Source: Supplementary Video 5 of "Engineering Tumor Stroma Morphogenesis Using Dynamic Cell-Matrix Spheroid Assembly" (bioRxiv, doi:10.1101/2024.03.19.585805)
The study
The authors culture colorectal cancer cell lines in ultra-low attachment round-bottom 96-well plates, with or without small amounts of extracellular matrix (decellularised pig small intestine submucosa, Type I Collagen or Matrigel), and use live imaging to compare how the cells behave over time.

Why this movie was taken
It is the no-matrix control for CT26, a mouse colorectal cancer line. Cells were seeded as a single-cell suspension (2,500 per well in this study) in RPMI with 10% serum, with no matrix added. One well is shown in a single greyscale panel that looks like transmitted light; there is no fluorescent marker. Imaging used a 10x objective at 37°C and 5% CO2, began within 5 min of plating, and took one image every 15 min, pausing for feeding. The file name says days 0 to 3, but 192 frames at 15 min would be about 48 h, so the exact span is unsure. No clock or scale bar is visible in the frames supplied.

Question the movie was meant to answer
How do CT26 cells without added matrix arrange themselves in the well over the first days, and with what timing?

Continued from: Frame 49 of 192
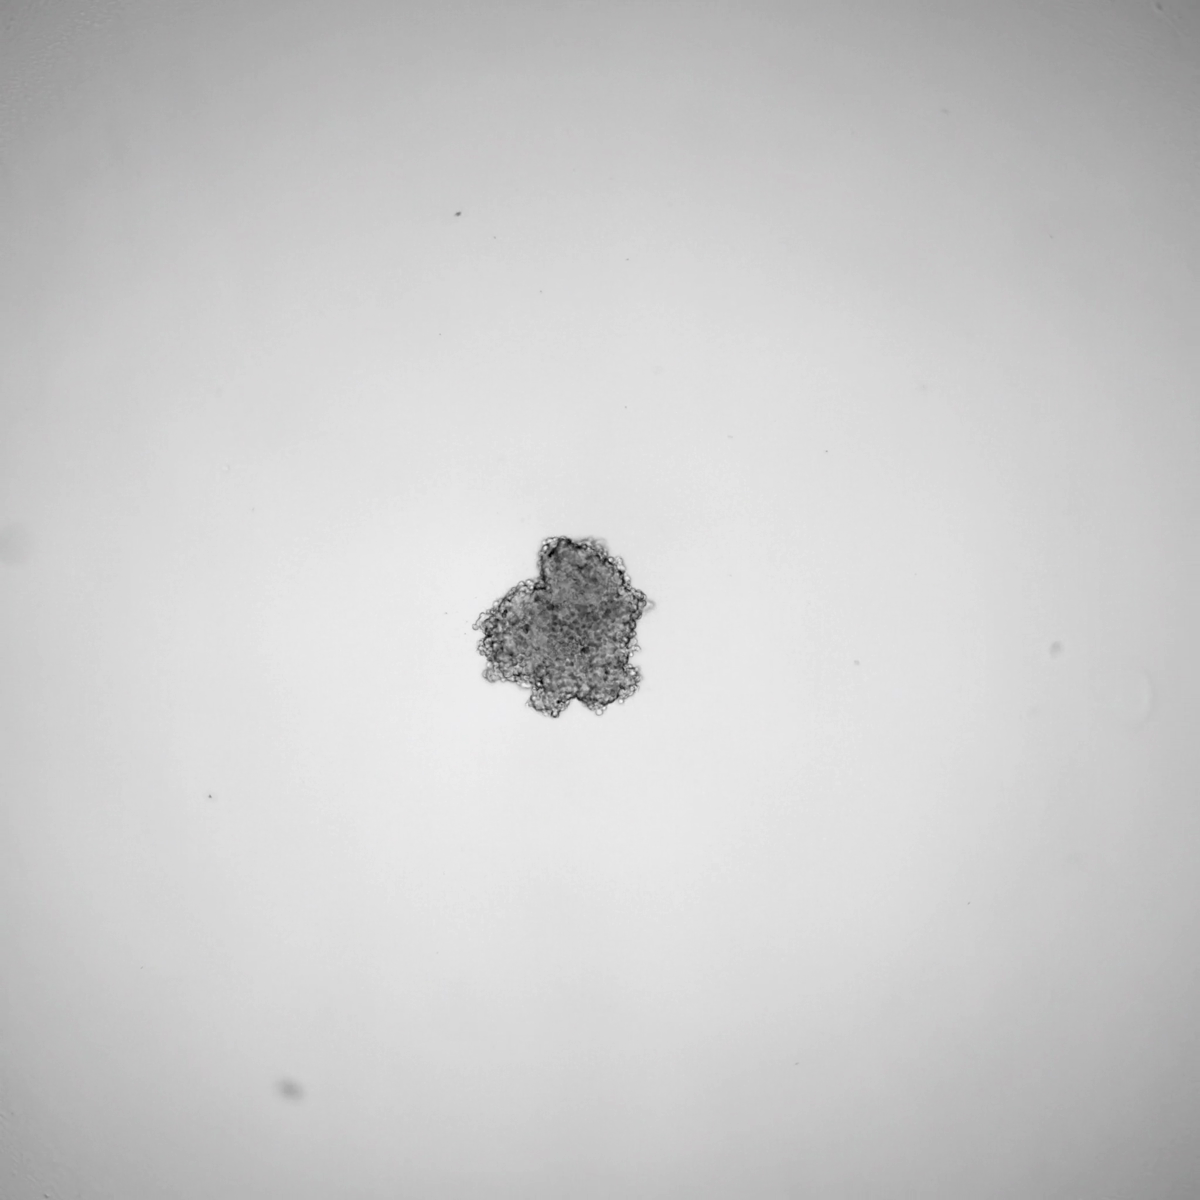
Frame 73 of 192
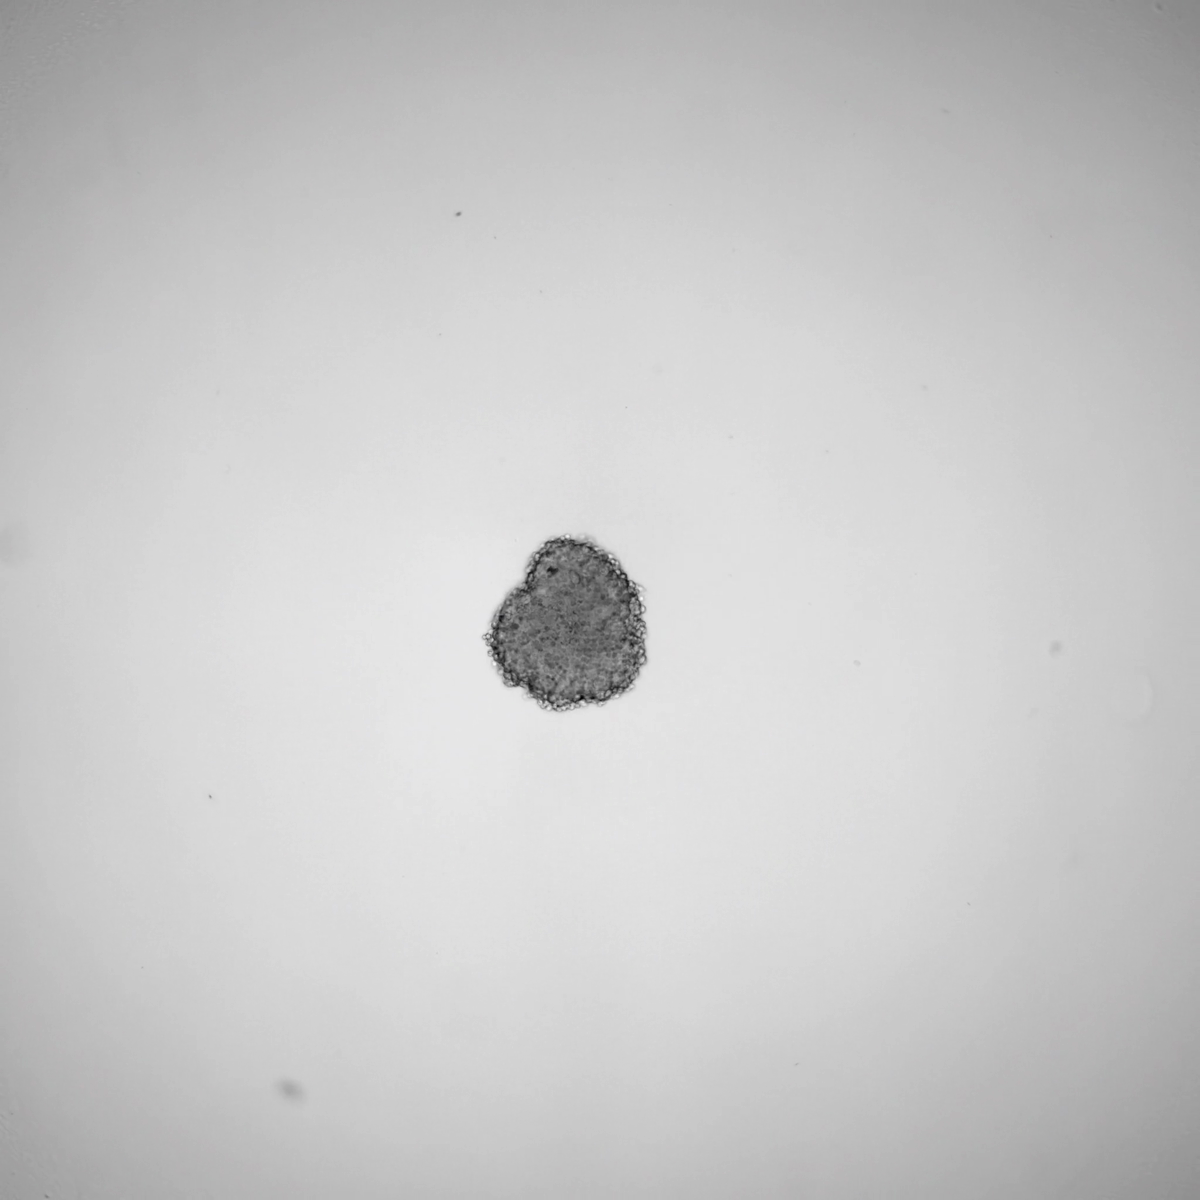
CT26 cells are now rounding their aggregate into a near-spheroid, erasing lobes over about six hours while its overall span barely changes. Rounding with so little further shrinkage suggests that the mass is behaving like a very viscous fluid: tension at its free surface and cell–cell adhesion draw cells into the notches as neighbours slowly rearrange.

The small notches at one end fill first, mostly within three hours, and the flank lobe then blends into the body. Change slows over the last two hours, leaving one shallow cleft between the two largest original lobes. Cell division could help fill the notches, but individual divisions are not resolved.

The interior becomes more even and the fringe tightens to a thin layer of rounded cells, probably because contacts are closer inside. All this happens without added matrix.

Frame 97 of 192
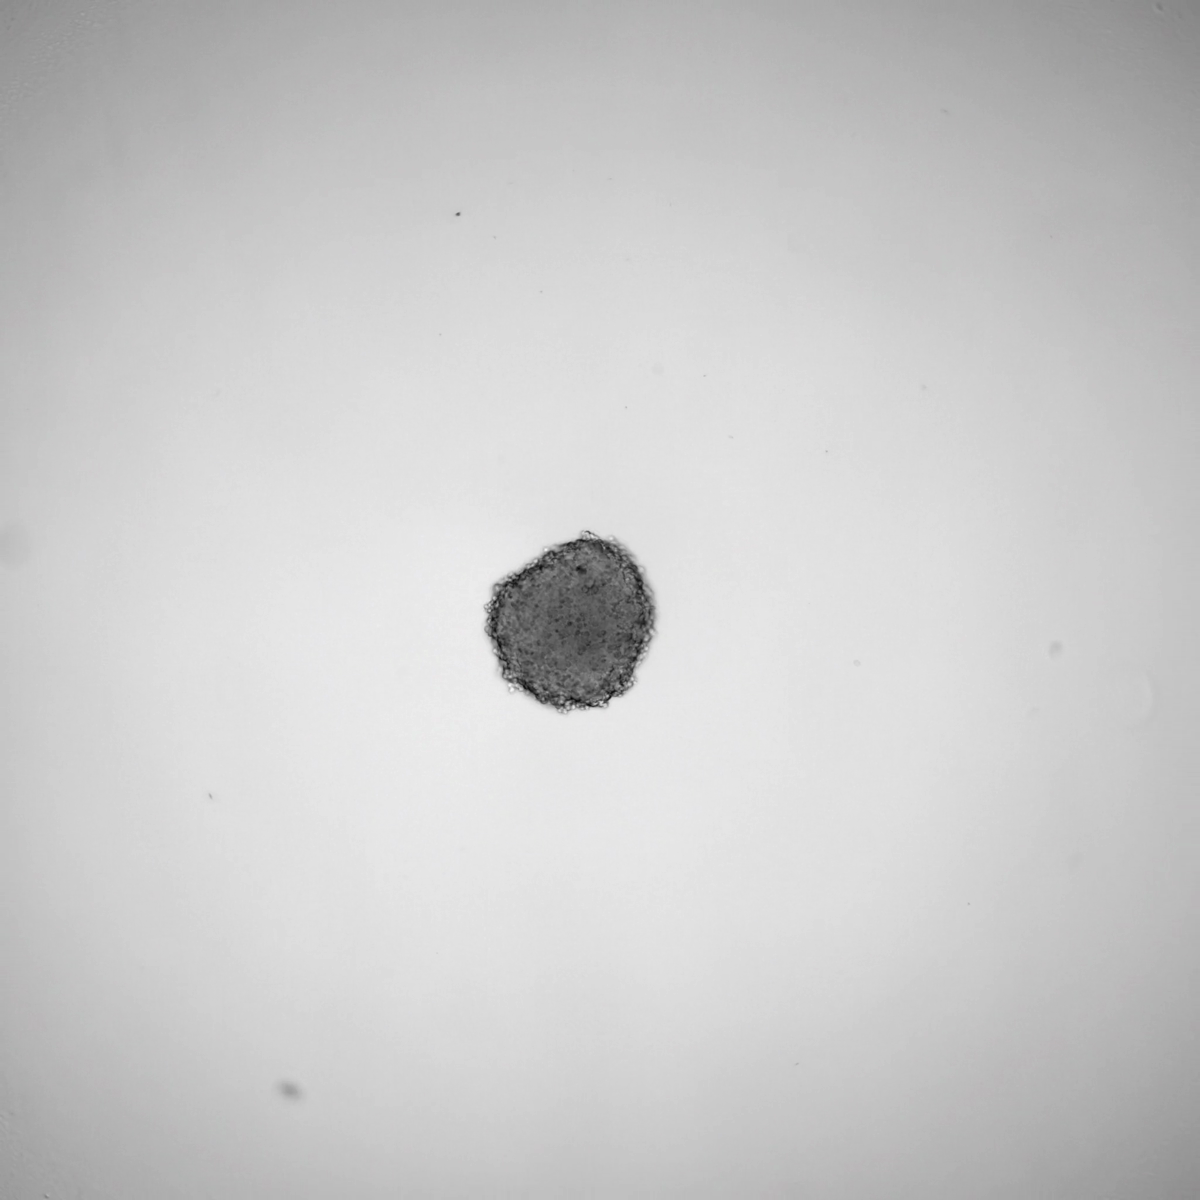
The CT26 cells finish merging their last two large lobes, and the spheroid they form now probably grows by division. The remaining cleft persists for about two hours and then disappears within another hour and a half, leaving a flattened side where it lay, as expected if surface tension and slow neighbour exchange are still rounding a very viscous tissue. The mass turns slowly at the same time, so a slight roll may account for part of the quick final step.

The outline also widens slightly, with projected area up by roughly a tenth over six hours, after the long earlier shrinkage. Filling the cleft accounts for some of this; proliferation could supply the rest, though no divisions are resolved. Sagging would widen the mass too, but it should thin the centre, which instead becomes optically denser. That fits a thicker, tighter core and does not by itself show death.

In the last 45 minutes the flattened side and a dark speck near it turn together by some 50 degrees, in three similar steps. The cells therefore move as one cohesive body with no firm hold on the well. A single jolt from handling would not give even steps; gentle, lasting fluid motion or collective cell movement could. Rounded cells still fringe the rim.

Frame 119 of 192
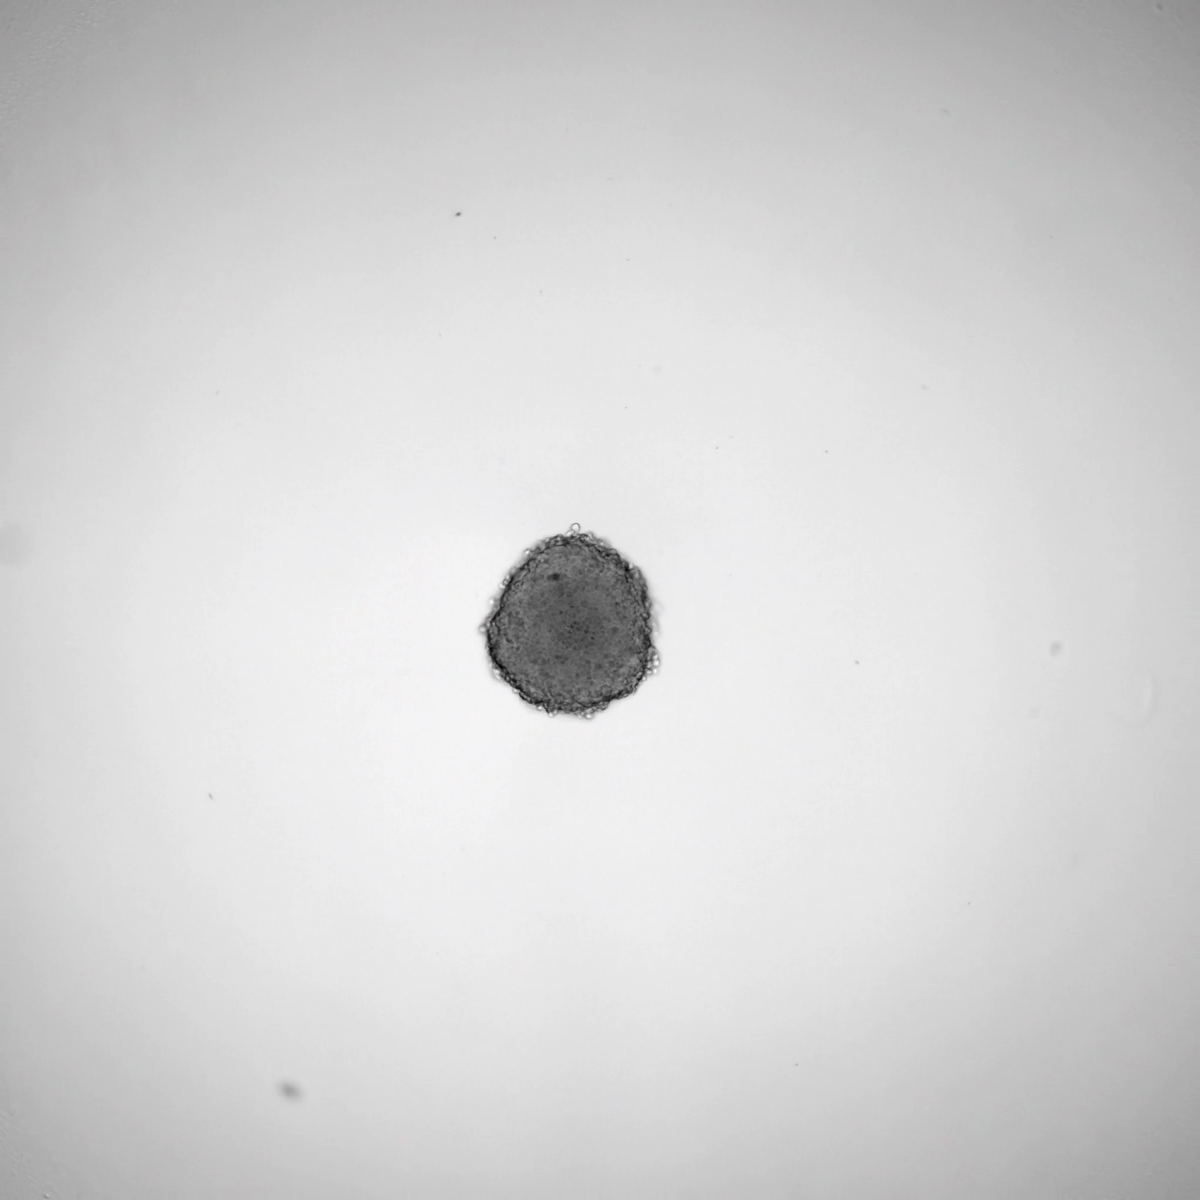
The CT26 spheroid has entered a phase in which its cells mostly hold their arrangement while the whole body slowly rounds and steadily enlarges. Over about five and a half hours the flattened flank becomes more convex, as expected if surface tension keeps smoothing the viscous tissue, while projected area grows by about 9%, much the same pace as in the previous six hours. CT26 typically doubles in roughly a day in flat culture, which would enlarge a sphere's outline by about 11% in this time. If the mass grows equally in depth, its volume would double in about 30 hours, so the cells could be dividing at nearly their usual rate with only modest loss or tighter packing. Divisions themselves are not resolved.

The interior looks smoother, with a diffuse dark centre that fits a thick, compact mass but does not show necrosis. Rounded cells still bead the rim; they could be weakly attached, dividing or dying.

The spheroid also swings to and fro, by up to about 20 degrees between images, and in the last hour the dark speck and flank turn together by about 20 degrees, back against the large earlier turn. It still moves as one body with little grip on the well.

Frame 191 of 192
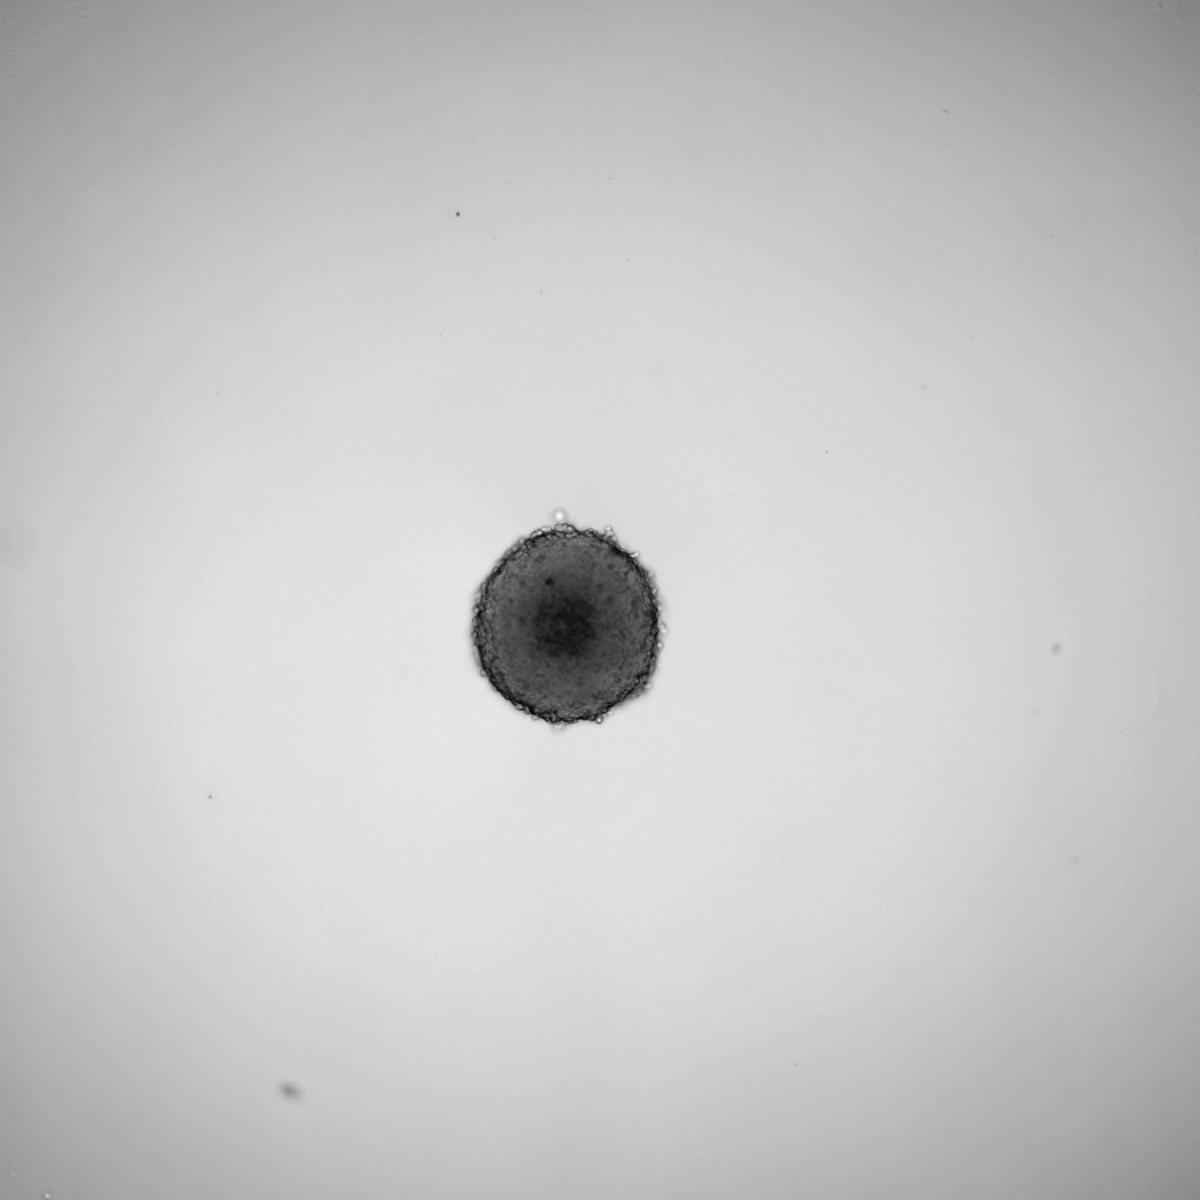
The CT26 cells have completed a nearly round spheroid that is still growing, more slowly toward the end, without added matrix. Over about 18 hours its flattened flank rounds out, as expected from surface tension acting while neighbours slowly rearrange. Its projected area rises by nearly a quarter. For about six hours it keeps the earlier pace, then slows to roughly 60% of it. If it grew equally in depth, its volume rose by 35 to 40%, clearly short of one doubling a day. Division probably supplies new cells, increasingly offset by slowed cycling, tighter packing or loss.

The core darkens into a distinct central zone, mostly in the last seven hours or so. Its optical density roughly doubles while the diameter grows by only about 12% and the zone halfway to the rim darkens by about a fifth, so greater thickness alone does not explain it. Denser packing or stressed and dying cells at the centre are better candidates. Poor oxygen supply is one possible cause, but CT26 spheroids under 300 µm across stained negative for a hypoxia probe after a week (PMC2579286), and the size here is uncalibrated. A viability or hypoxia marker would be needed to decide.

The spheroid keeps swinging to and fro as one body with almost no net turn. Rounded cells persist at the rim, but no invasive strands extend outward, and the well offers little grip for spreading.

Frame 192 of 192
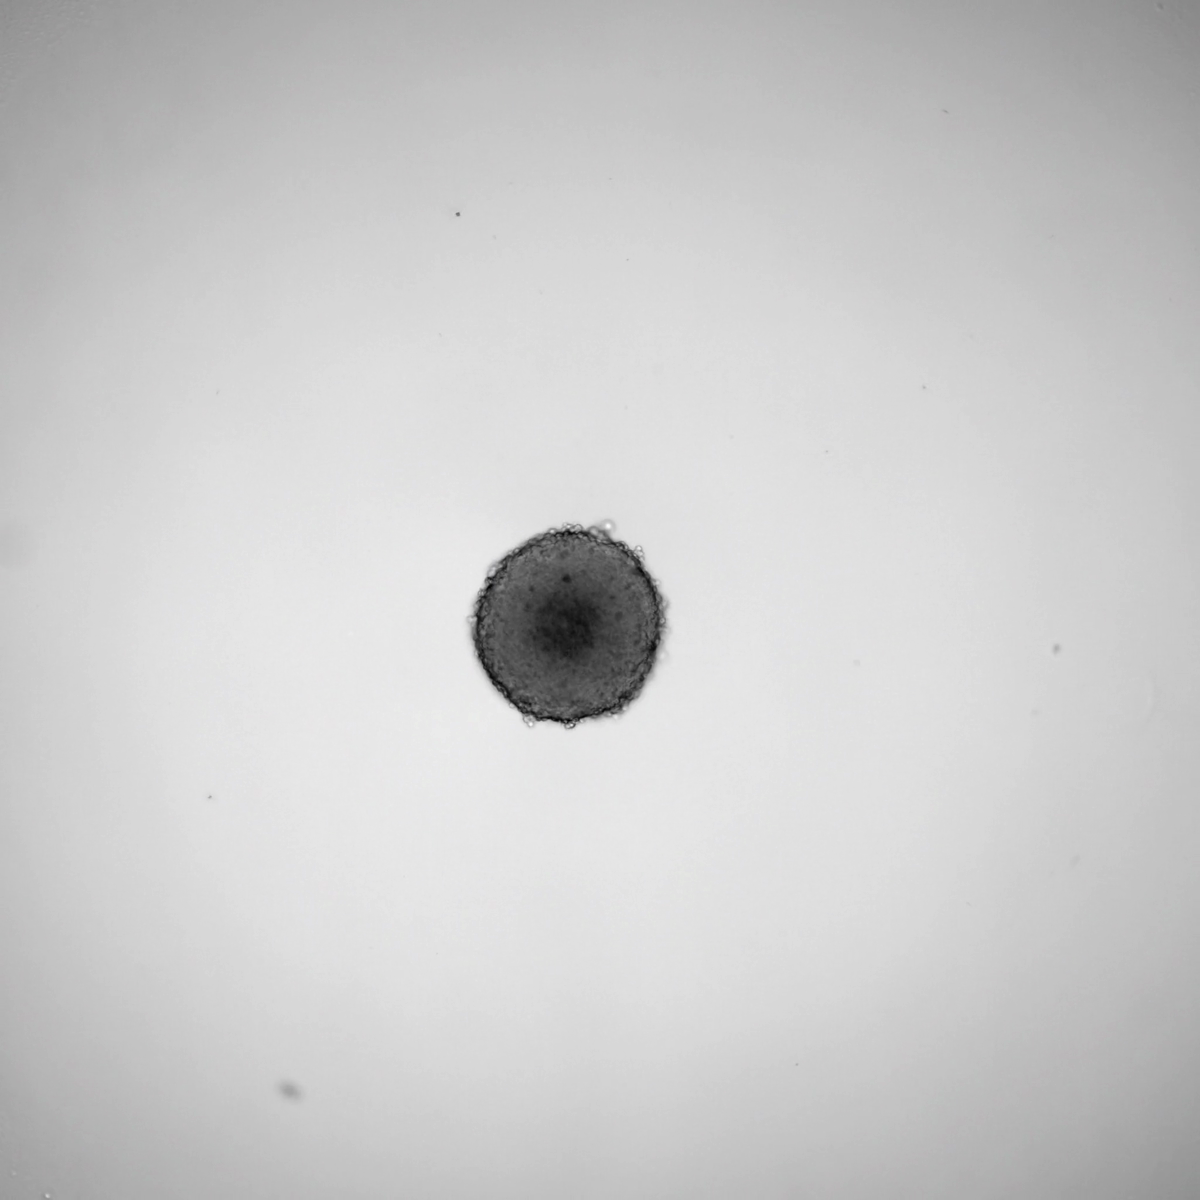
The CT26 spheroid turns as one body in this last interval, without measurably growing or changing shape. The dark speck and the rounded cells on opposite sides of the rim all swing the same way by nearly 20 degrees, while the outline stays almost in place. Shared rotation shows that the cells now hold together firmly and still have little grip on the well. Rim cells travel about four cell diameters in 15 minutes, faster than usual crawling. The swing is only slightly larger than the to-and-fro turns of the previous day, which brought almost no net rotation, so gentle fluid motion rocking a loose body is more likely than cells crawling together in one direction. Collective cell movement cannot be excluded.

The dark core stays centred, so it belongs to the middle of the spheroid, but a turn about the vertical axis cannot separate denser packing from stressed or dying cells. This control therefore ends with CT26 cells having gathered within half an hour, formed a network in hours, compacted by about half a day and rounded over the following day or more, all without added matrix.

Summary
CT26 cells without added matrix build a spheroid in overlapping steps, each probably driven by a different force. Gravity and the low-grip curved floor gather the dispersed round cells into a flat disc within about 30 min. By about 2.5 h cells stick to one another and open holes, forming a loose network, so adhesion is acting as well as packing. From then to about 11 h the network draws in, thickens and closes its gaps, most likely as actomyosin pulls across cell–cell contacts while cells stack. CT26 cells lack E-cadherin (PMC11079191), so integrins or other adhesion molecules must hold them. From about 12 to 24 h lobes merge while the overall span changes little, as in a very viscous fluid rounded by surface tension and slow neighbour exchange. From about 15 to 18 h the mass enlarges, probably through division, with an estimated volume doubling near 30 h that slows after about 36 h. By about 48 h it is nearly round with a dark core. Its swinging to and fro as one body shows firm cohesion and little hold on the well. Molecules, forces and divisions are inferred, not seen.

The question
The movie answers the question clearly for this well's arrangement and partly for exact timing. CT26 cells start dispersed (frame 1), gather into a disc by about 30 min (frame 3), form a perforated network by 2.5 h (frame 11), and contract it from 5 to 11 h (frames 22 and 46). Their lobed, compact mass at 12 h (frame 49) becomes a near-spheroid by 18 to 24 h (frames 73 and 97) and is almost round by 48 h (frames 119 to 192). Added matrix is therefore not required. The study's HT-29 well without matrix also gathers into a disc in half an hour, so that first step belongs to the well more than to CT26. Feeding pauses and the missing clock make later times approximate, and one control well cannot show variability or what matrix changes.

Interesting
First, holes widen while the network shrinks (frames 11 to 22). Cell tension may be tearing weak strands as it strengthens clumps. HT-29 cells in the same kind of well keep a more even, more slowly shrinking sheet over these hours, so the behaviour is not simply the well's shape. I am fairly confident that adhesion is involved, less so about contractility. Blebbistatin or a ROCK inhibitor would test tension; calcium removal, RGD peptides or EMMPRIN knockdown would test which adhesion matters in a line without E-cadherin.

Second, growth slows after about 36 h and the core darkens most in the last seven hours or so (frames 119 to 191). The core's optical density roughly doubles while the diameter grows by about 12%, so thickness alone does not explain it; packing, hypoxia, arrest or death could. The darkening is clear, its cause is not. Sections stained for EdU, cleaved caspase-3 and pimonidazole, with depth measured by light-sheet imaging, would separate these.

Third, rounded cells persist at the rim after the inside becomes smooth (frames 49 to 192). They could be weakly adherent, mitotic or dying; I cannot rank these. Live nuclear and death markers, phospho-histone H3 and adhesion-molecule staining would distinguish them.

